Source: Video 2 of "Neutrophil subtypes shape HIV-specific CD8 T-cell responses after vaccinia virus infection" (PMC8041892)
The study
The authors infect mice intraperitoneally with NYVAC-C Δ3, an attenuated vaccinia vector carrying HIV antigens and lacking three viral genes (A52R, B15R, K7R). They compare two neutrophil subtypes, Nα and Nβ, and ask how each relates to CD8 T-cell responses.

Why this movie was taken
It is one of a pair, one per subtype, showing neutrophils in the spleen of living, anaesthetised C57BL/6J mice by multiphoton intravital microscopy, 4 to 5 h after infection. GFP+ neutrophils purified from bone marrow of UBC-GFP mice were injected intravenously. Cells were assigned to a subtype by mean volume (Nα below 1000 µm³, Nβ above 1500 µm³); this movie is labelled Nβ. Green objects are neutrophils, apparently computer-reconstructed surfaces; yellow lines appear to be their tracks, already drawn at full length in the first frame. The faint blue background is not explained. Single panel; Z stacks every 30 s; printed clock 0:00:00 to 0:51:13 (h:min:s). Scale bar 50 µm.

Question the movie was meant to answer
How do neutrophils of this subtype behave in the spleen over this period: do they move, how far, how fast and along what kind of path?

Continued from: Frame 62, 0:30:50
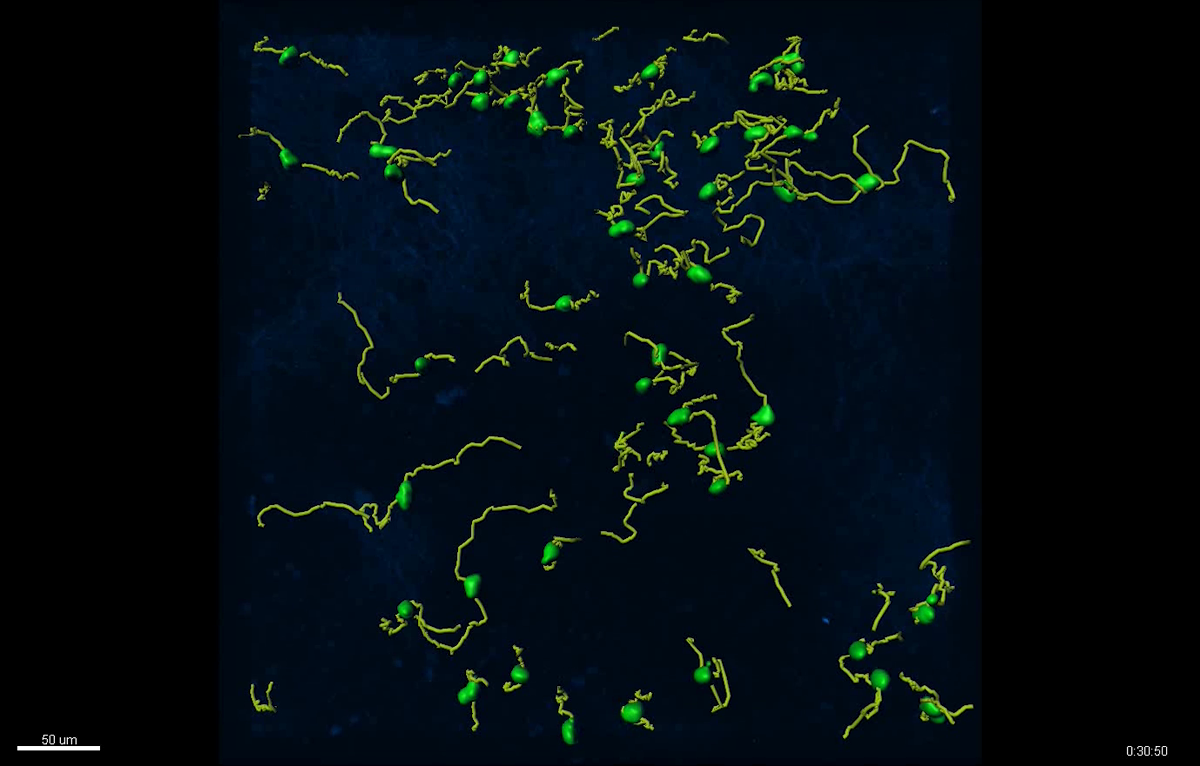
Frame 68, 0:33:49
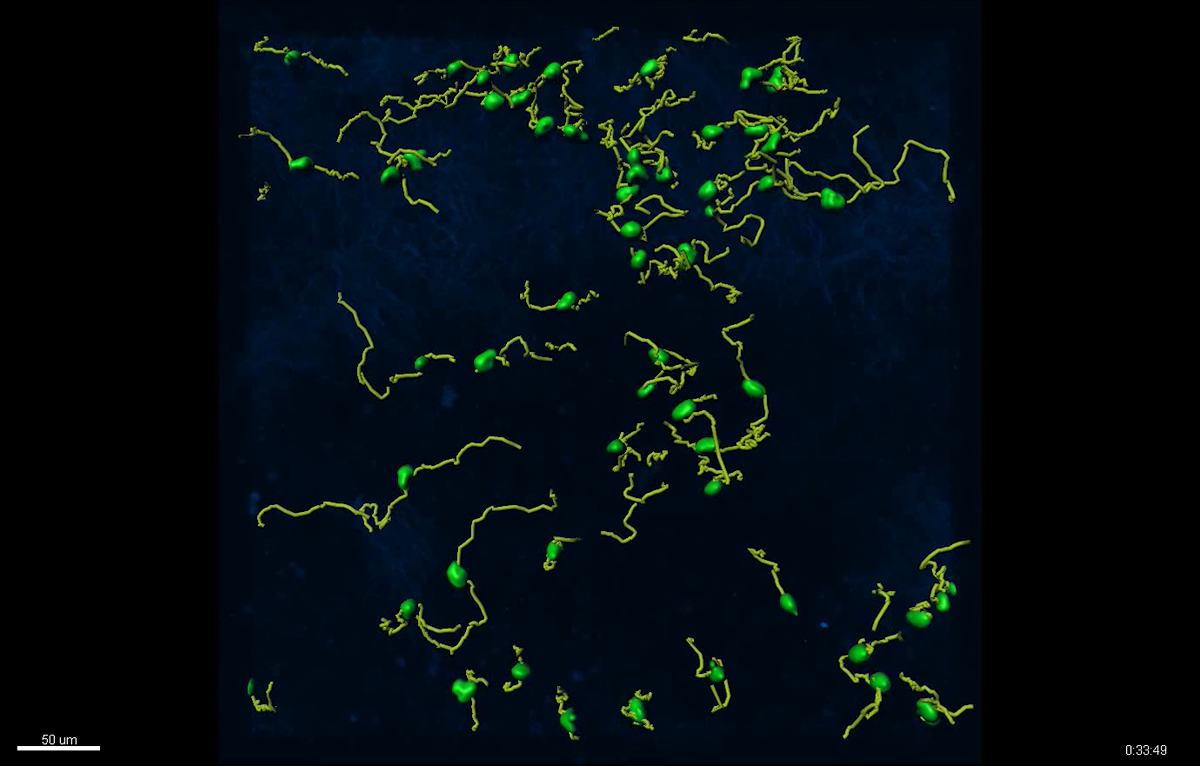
The Nβ neutrophils keep the same split, with a few cells crawling along established paths and most staying put. The right-edge cell covers about 24 µm more at a steady 8 µm/min, lengthens along its path, then ends broad and lobed. Its run has now outlasted several shape cycles, so polarity probably persists while front and rear take turns leading.

Right of centre, a neutrophil shows such a cycle. It becomes two-lobed within 30 s, swells at the leading end, and is compact again by about 90 s, moving some 19 µm overall, mostly early. That order fits forward protrusion followed by rear retraction.

In the crowded upper centre, a surface lost at the last time point returns within 30 s, supporting a depth or reconstruction dropout. The small piece beside the thin-waisted cell also disappears, which favours a retracted rear over a second cell. Two other neutrophils, left of centre and at lower right, appear abruptly, probably entering from another depth.

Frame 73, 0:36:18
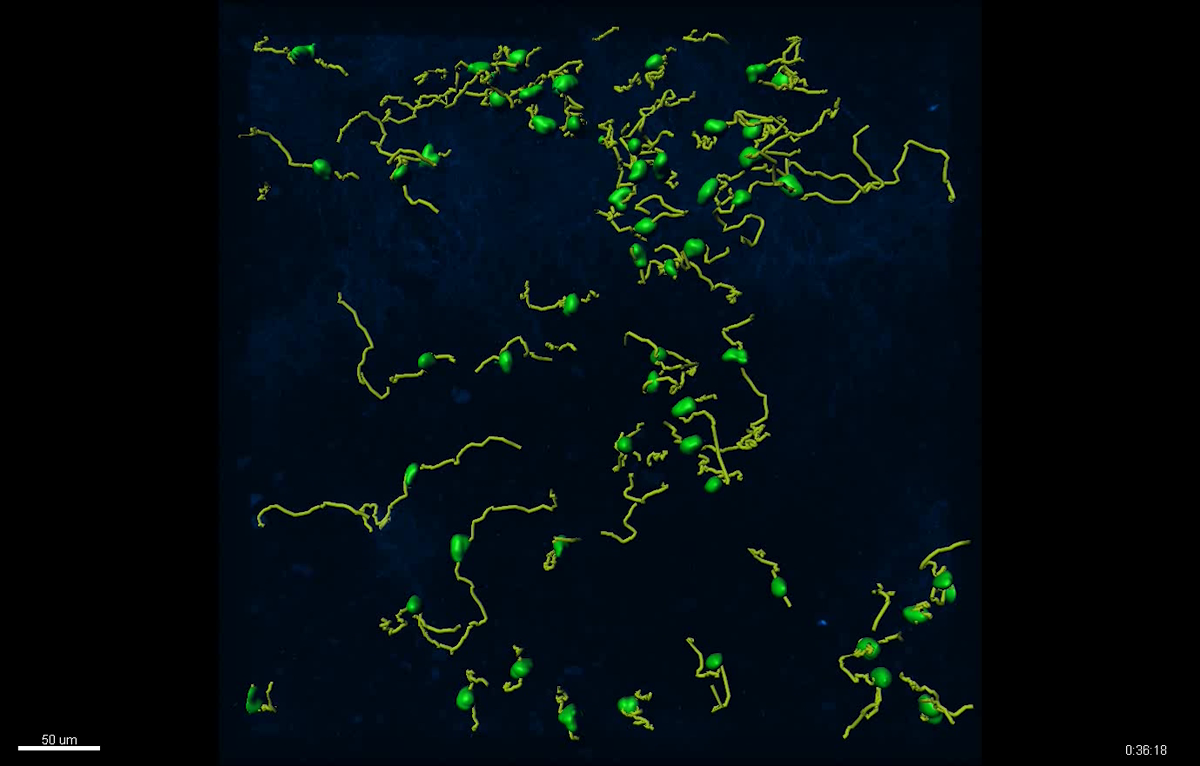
The crawling Nβ neutrophils keep their polarity while most others hold, sharing only a 2–3 µm shift. The right-edge cell covers another 26 µm at about 10 µm/min, against that shift, and enters the dense group. It loses its broad form, stretches and ends slimmer, consistent with repeated protrusion and rear retraction during one sustained run.

Right of centre, the neutrophil that advanced earlier travels about 23 µm, mostly in the first 1.5 min. It elongates, becomes small, then broadens sideways as it slows. A similar broadening preceded the right-edge cell's turn, so this one may be repolarising, although partial passage through depth could change its apparent size.

At lower left, a neutrophil nearly pauses, stretches into a two-lobed body after about two minutes, and makes most of its 16 µm advance late. Lengthening before displacement again suggests the front extends before the rear follows. The left-hand crawler, by contrast, lengthens but barely advances, so elongation alone does not guarantee a run.

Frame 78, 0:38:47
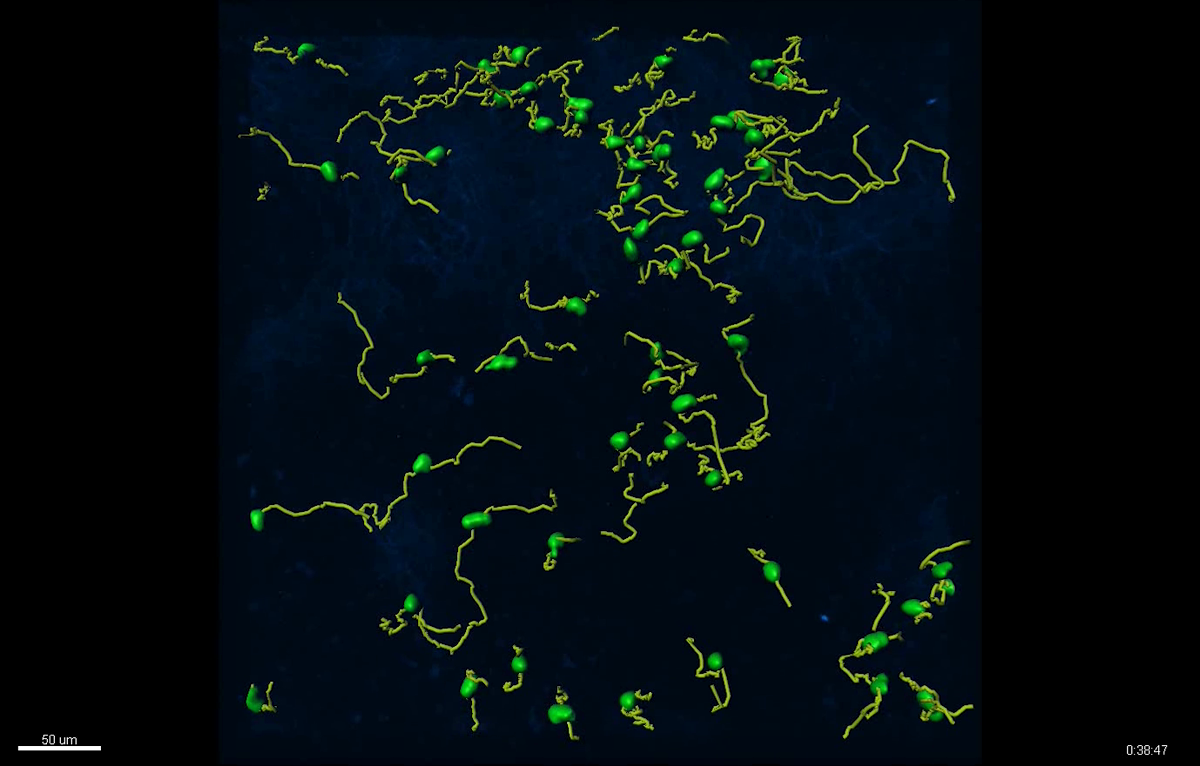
The Nβ neutrophils show a turn built through shape change, while most others stay confined. The lower-left crawler broadens, stretches, becomes two-lobed at the bend, then realigns almost at right angles, covering about 20 µm before nearly pausing. That order suggests a new front forms and the rear follows, though a bend in the tissue could guide it. Right of centre, the cell that broadened earlier instead rounds up and creeps about 8 µm onward, so broadening does not reliably predict a turn.

The right-edge cell slows after another 18 µm, now among the dense group. In the crowded upper centre, a neutrophil moves about 17 µm, mostly late, until it touches a slower neighbour, by attraction or chance. The left-hand crawler's earlier lengthening is followed by a delayed 9 µm advance as it rounds up, perhaps rear retraction.

Another neutrophil appears at the far left edge, probably entering the volume, then stays put.

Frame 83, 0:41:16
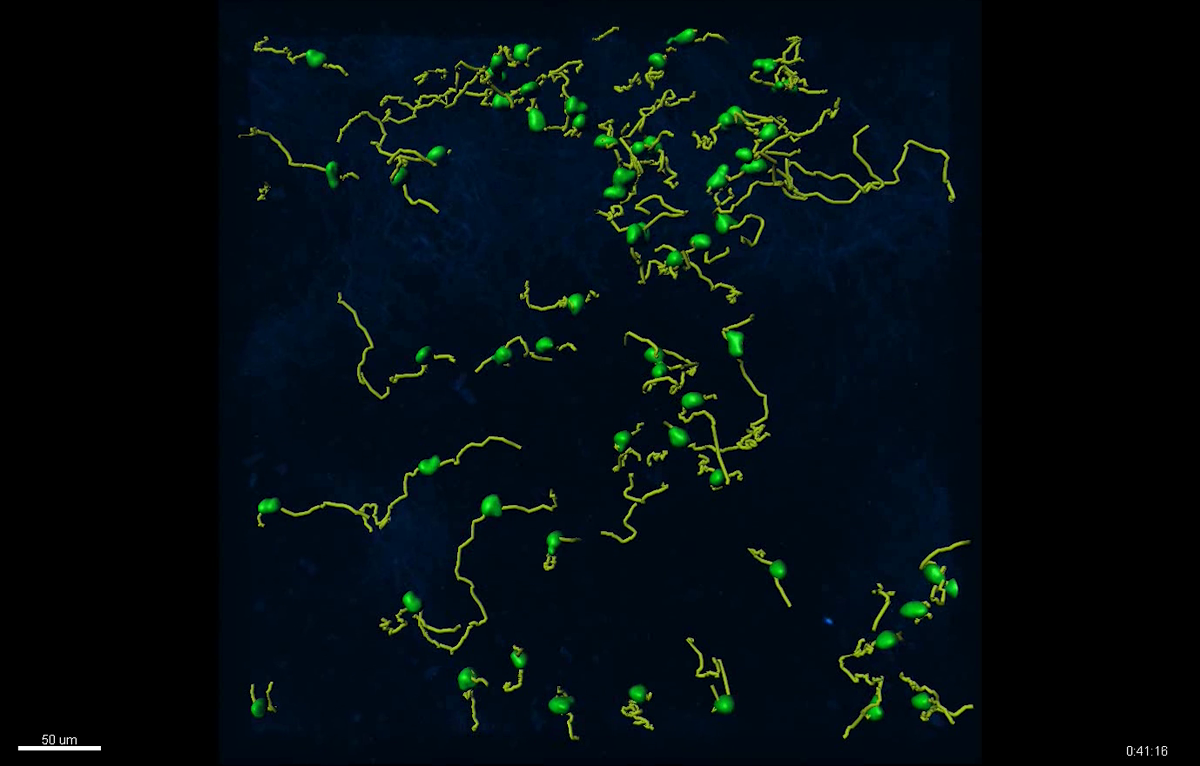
The Nβ neutrophils again change state one by one: a resting cell bursts into motion while a long-distance crawler stalls. Near the bottom, one neutrophil holds for about a minute, then covers some 27 µm in 1.5 min (about 18 µm/min), against the small shared shift of the slow cells, and is already slowing at the end. Like the faster burst seen earlier below the centre, it began from rest and was brief, so high speed seems to come in short bouts, probably of strong polarity. At lower right, another advances about 15 µm more evenly.

The right-edge cell, now within the dense group, shifts only about 5 µm. Local adhesion, crowding or an attractant could arrest it. The lower-left crawler continues along its new axis for about 14 µm, rounding up, so its turn has held.

Right of centre, the neutrophil that had been creeping onward becomes lobed and stretched without advancing, again separating shape change from travel. New surfaces near the centre and at the top edge enlarge after appearing, consistent with entry into the volume.

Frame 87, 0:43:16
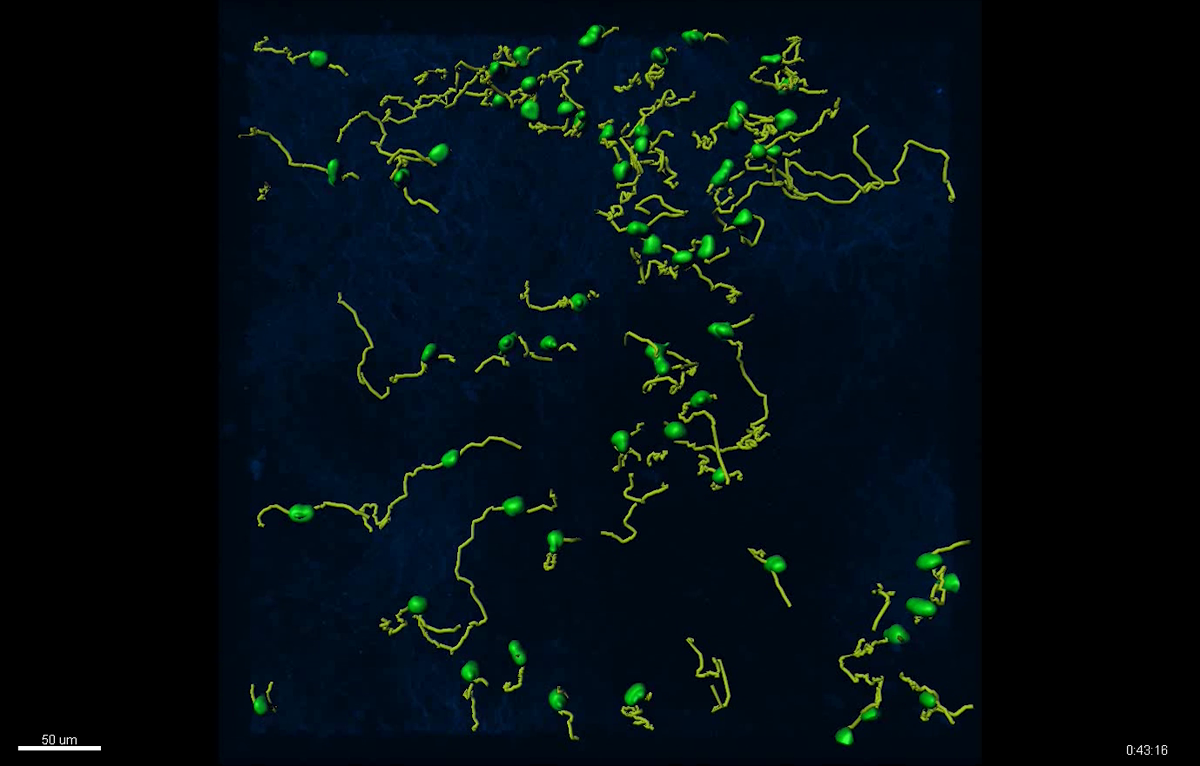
The Nβ neutrophils again change state independently: one recent arrival leaves its resting place, a crawler turns, and a sprinter stops. At the far left, the neutrophil that had stayed put since entering stretches along its path and crawls about 20 µm, slowly at first and then at about 12 µm/min, so its pause was a reversible hold.

Right of centre, the neutrophil that had stretched without advancing now swings its long axis through nearly a right angle while moving about 11 µm. That earlier shape change may have been repolarisation in progress. The left-hand crawler moves about 13 µm, mostly late, while the lower-left crawler elongates and keeps its new axis for a similar distance.

The bottom sprinter shifts only a few micrometres and then vanishes. Its burst was therefore brief, and it may have left the imaged depth. In the dense group, a touching pair disappears together and only one surface returns, which fits depth or reconstruction dropout better than coordinated departure.

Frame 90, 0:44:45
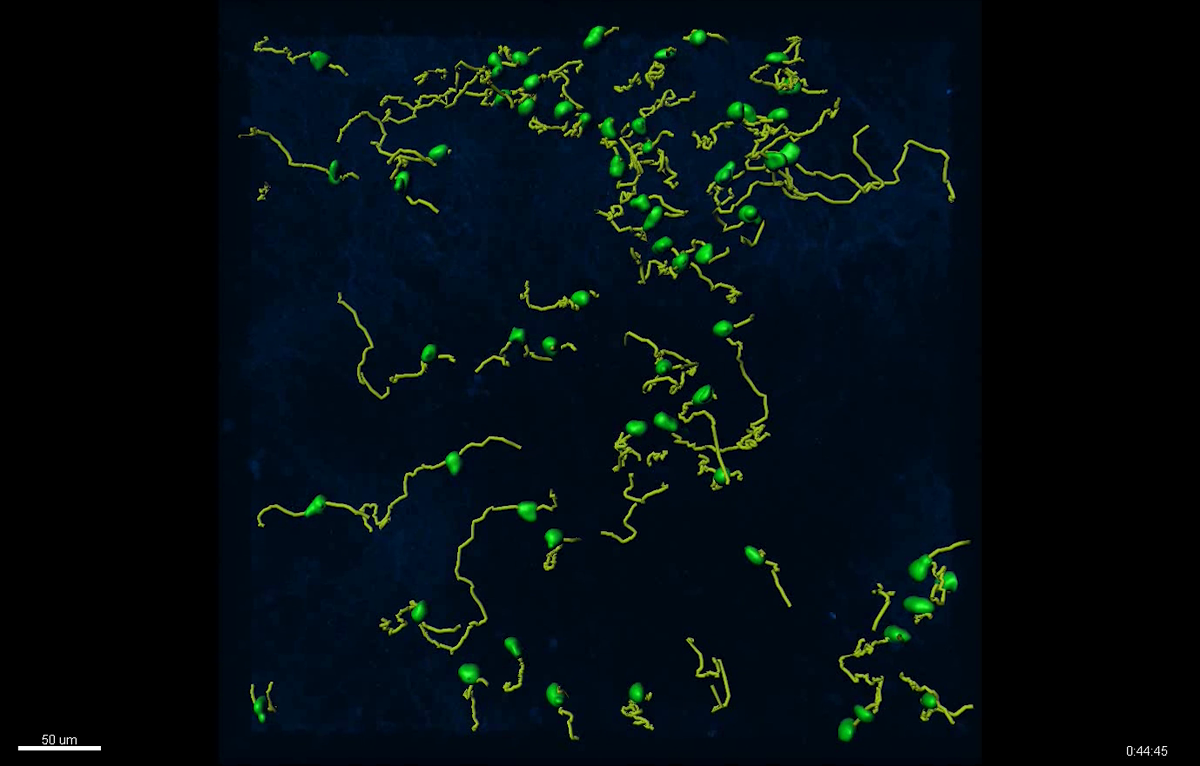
The Nβ neutrophils advance in short protrusion–retraction steps, with no long runs in this 1.5 min. Below the centre, a neutrophil first appears as two touching surfaces, one at its original site and one ahead; within another 30 s only the forward one remains, about 12 µm on, and then it stays put. That order fits a leading lobe filling with cytoplasm before the rear is pulled in, although a second cell entering as the first leaves would look similar.

The lower-left crawler shows a related cycle, thinning to a dumbbell before becoming compact some 10 µm farther along. The far-left cell also lengthens and advances about 10 µm, slower than before, while the left-hand crawler halts after its late move. At lower right, another neutrophil elongates and travels about 13 µm, mostly after the first 30 s.

In the dense group, a touching pair shifts about 10 µm together as both surfaces enlarge, beyond the small shared drift. They may be following a common path, but partial passage through depth limits that reading.

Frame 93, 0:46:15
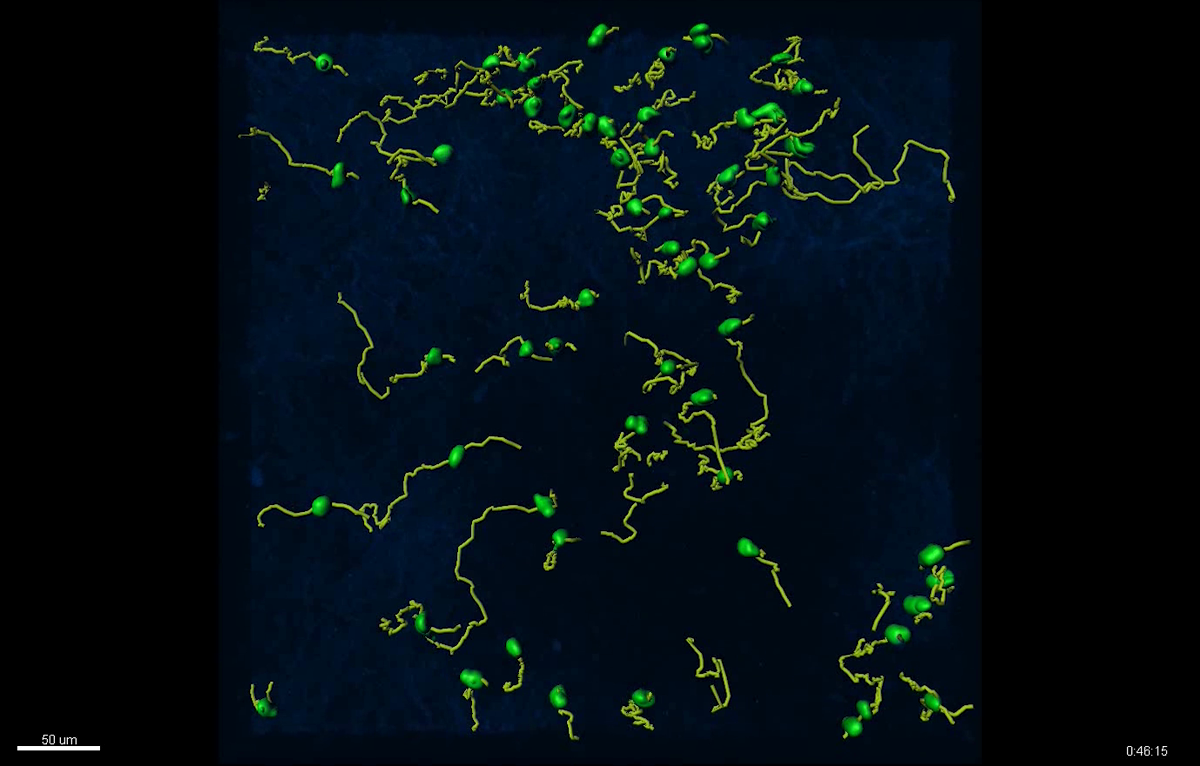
The Nβ neutrophils make mainly short local moves here, and contacts in the dense group prove changeable. The large touching pair separates, its centres going from roughly 10 to 25 µm apart, with one cell making most of its 10 µm move in the last 30 s. Nearby, another neutrophil stretches away from its partner until its surface joins a neighbour's. Any adhesion is therefore probably weak, and shared travel need not mean lasting association, though the reconstruction cannot show whether membranes truly touch.

Left of centre, a neutrophil elongates across its earlier route, then becomes compact as it moves about 9 µm in a new direction, consistent with repolarising its front before retracting its rear. The lower-left crawler bends and gains about 10 µm, some 2 µm of it the shift shared by slow cells. The far-left cell barely exceeds that shift, so its run has paused.

Below the centre, two neighbouring surfaces disappear one after the other; a two-lobed body then appears at the first one's site, favouring depth or reconstruction dropout for at least that cell.

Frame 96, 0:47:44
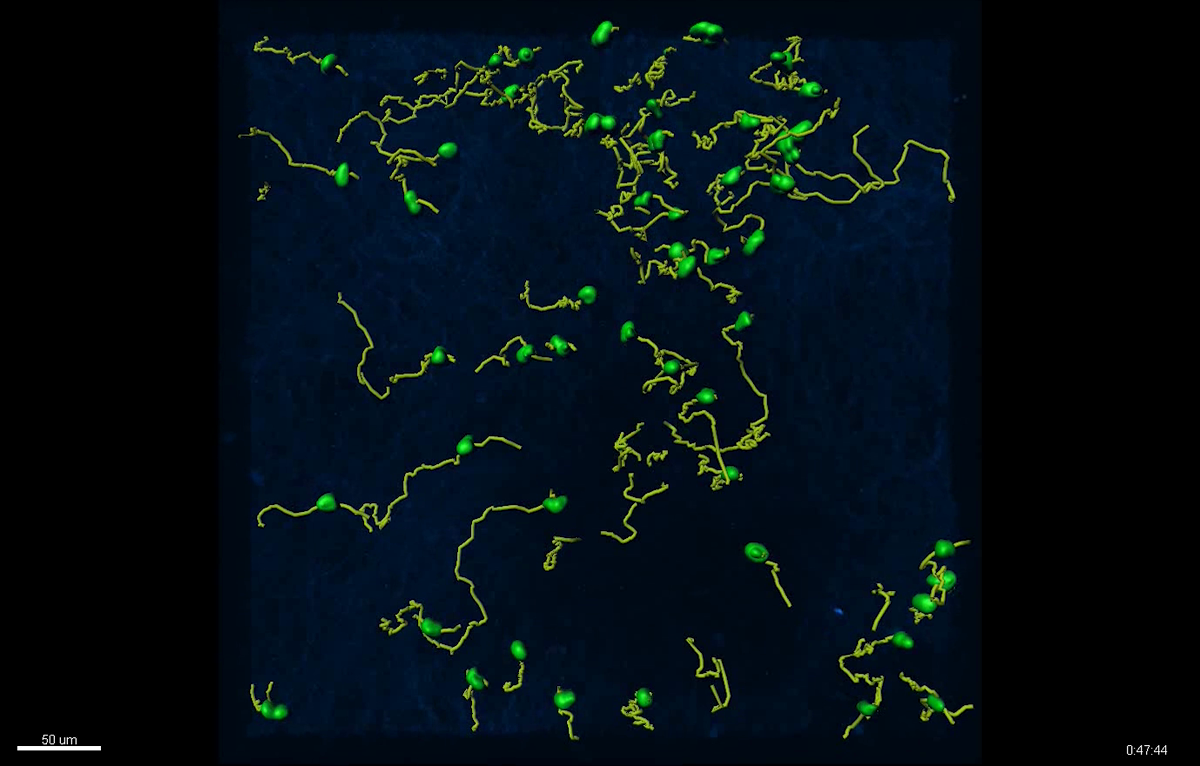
The Nβ neutrophils make only short steps in this interval, the clearest being a turn. Just below the dense group, a compact neutrophil first stretches sideways, with a small trailing piece. It then realigns almost at right angles and advances about 14 µm, mostly in the last minute and not along the 2–4 µm shift shared by slow cells. Stretching before travel again suggests a new front forming before the rear retracts, though tissue structure could bend its path. A neighbour below lengthens, creeps about 9 µm and rounds up.

In the dense group, the large joined surface separates within 30 s, and an elongated surface later lies against a different neighbour, so contacts remain changeable.

Visible Nβ surfaces fall from about 58 to 48 in these 90 s. Below the centre, the two-lobed body rounds up and then vanishes, as does a cell farther down; three more are lost one by one in the crowded upper centre. The background signal brightens as they go, so a shift of the tissue through the imaged depth explains this loss better than cells leaving. Another neutrophil appears nearer the centre and stays put.

